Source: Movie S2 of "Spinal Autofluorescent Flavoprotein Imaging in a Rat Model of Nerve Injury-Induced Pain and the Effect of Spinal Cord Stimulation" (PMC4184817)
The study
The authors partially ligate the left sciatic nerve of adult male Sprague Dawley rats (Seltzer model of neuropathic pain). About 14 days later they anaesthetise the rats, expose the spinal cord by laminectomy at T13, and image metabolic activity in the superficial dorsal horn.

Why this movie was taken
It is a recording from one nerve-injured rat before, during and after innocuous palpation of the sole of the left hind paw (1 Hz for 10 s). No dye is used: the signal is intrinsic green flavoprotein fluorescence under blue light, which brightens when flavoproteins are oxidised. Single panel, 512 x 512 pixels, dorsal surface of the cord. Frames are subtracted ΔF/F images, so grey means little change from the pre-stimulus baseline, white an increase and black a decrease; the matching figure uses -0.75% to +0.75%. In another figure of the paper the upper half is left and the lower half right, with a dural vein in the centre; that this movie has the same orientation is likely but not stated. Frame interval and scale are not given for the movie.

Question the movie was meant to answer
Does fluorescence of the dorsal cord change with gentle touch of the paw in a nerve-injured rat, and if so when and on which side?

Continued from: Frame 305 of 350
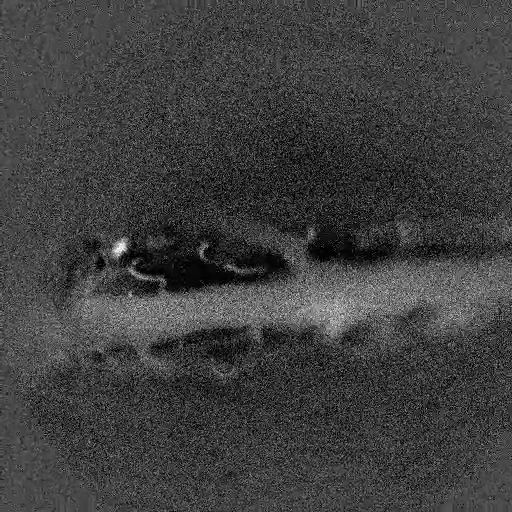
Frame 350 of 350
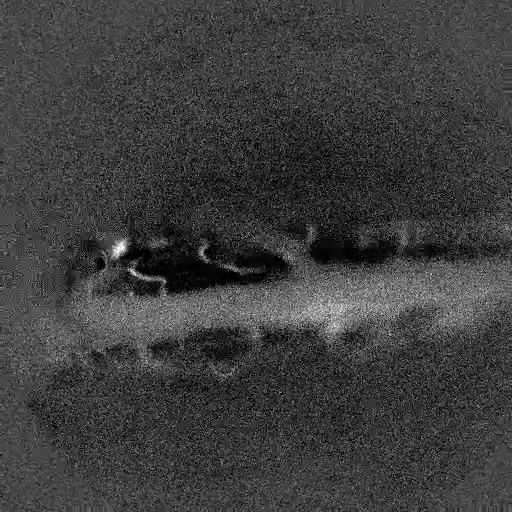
The dorsal cord ends the recording still dimmed, but its loss has levelled off: over this last stretch neither side recovers or falls clearly further. The diffuse dark patch on the probable left, injured side persists through each cycle and is nearly twice as deep as the loss at the same distance on the right. Such a slow, stable deficit fits added parenchymal blood or flavoprotein reduction, with photobleaching probably contributing on both sides. Only the left margin of the undivided vein still darkens while the trunk beside it lightens, which fits a slow shift, a focus change or altered filling of the vein.

The surface vessels still brighten and fade every three to four frames, so the fast driver outlasts the ten bouts of movement; its cycle is about one eighth shorter than at the start. If the bouts were one-second touches, this rhythm exceeds two cycles per second, quick for anaesthetised breathing, so a slowly sampled pulse remains a serious alternative. The right-sided branch brightens with this cycle where it joins the trunk, so my last note should not have treated all of that light as a lasting change; only the part within the trunk persists.

The recording shows no convincing touch-evoked flavoprotein oxidation on either side. A weak response could be hidden by the movement during palpation, and the left-sided dimming follows the probable touches without being proved to result from them.

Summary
Gentle touch normally excites Aβ afferents that end mainly in deep dorsal horn. After nerve injury, weakened inhibition could let touch drive superficial neurons too, raising mitochondrial electron transport and flavoprotein fluorescence. At frames 1–66 the cord moves rhythmically every four frames, probably with breathing or a slowly sampled pulse, while the midline vein lightens steadily from dark to light, crossing its baseline at about frames 25–30. The parenchyma stays near baseline, drifting slightly lighter, more on the probable left.

At frame 67 a second movement begins abruptly. It comes in ten bouts, about nine frames apart, and ends by about frame 152. Each bout throws a coarse relief across the probable left side and a weaker one across the right. Ten bouts match the stated palpation of 1 Hz for 10 s, so they very probably mark the stimulus, at about nine frames per second.

As the bouts end, the left dorsal cord starts to dim. By frames 248–256 both sides are darker and the left loss near the vein is about twice the right. It deepens, with a brief partial rebound on both sides near frame 260, and levels off after about frame 310. The trunk of the vein stays light while its left margin darkens to the end, suggesting less absorbing blood, displacement or focus change.

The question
The movie answers this partly. Dorsal cord fluorescence changes, but no convincing touch-evoked brightening appears on either side. During the ten bouts the probable left, injured side is lighter than the right, even in the quiet phases between bouts. However, it is about as light just before the first bout, and most of the added difference comes from the right side dimming within one frame of the first push, which is too abrupt and on the wrong side for neuronal metabolism. The fine relief itself is displacement, and could hide a weak response. The clearest lasting change is a left-dominant decrease that starts as the probable palpation ends. It could be a late effect of touch, through blood or flavoprotein reduction, but drift and bleaching are not excluded. Orientation is not confirmed, paw contact is not shown directly, and no uninjured or unstimulated control is available; the study's companion recording with electrical nerve stimulation lacks the ten bouts.

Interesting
1. The left-dominant dimming begins with the end of the bouts and outlasts them by about 200 frames. Far from the midline both sides fade equally, so the excess is local. It could mean more parenchymal blood, flavoprotein reduction or uneven bleaching. I am confident of its timing and place, not of its cause. Unstimulated recordings, with reflectance imaging at a haemoglobin isosbestic wavelength, would help separate these.

2. The vein lightens from the first frames, long before the probable touches, so touch did not start it. Its left margin then reverses, and tissue just beside it is dark by about frame 280, while light strengthens deeper in the trunk. The vein may be changing calibre or filling, or the cord may be drifting laterally or in depth. I am confident of the sequence, less so of biology. Vessel-diameter measurements on unsubtracted, registered images would test it.

3. Two rhythms have different drivers. The fast one spans the recording and its cycle shortens from about 4.1 to 3.5 frames. If nine frames make a second, that is about 2.2 to 2.6 cycles per second, quick for anaesthetised breathing, so an undersampled pulse is possible; a quickening after touch could be arousal, but this is a guess. The slow one is probably palpation, transmitted through the limb or a withdrawal reflex. Synchronised respiration, ECG, paw contact and hindlimb EMG, then neuromuscular block under ventilation and adequate anaesthesia, would distinguish them.

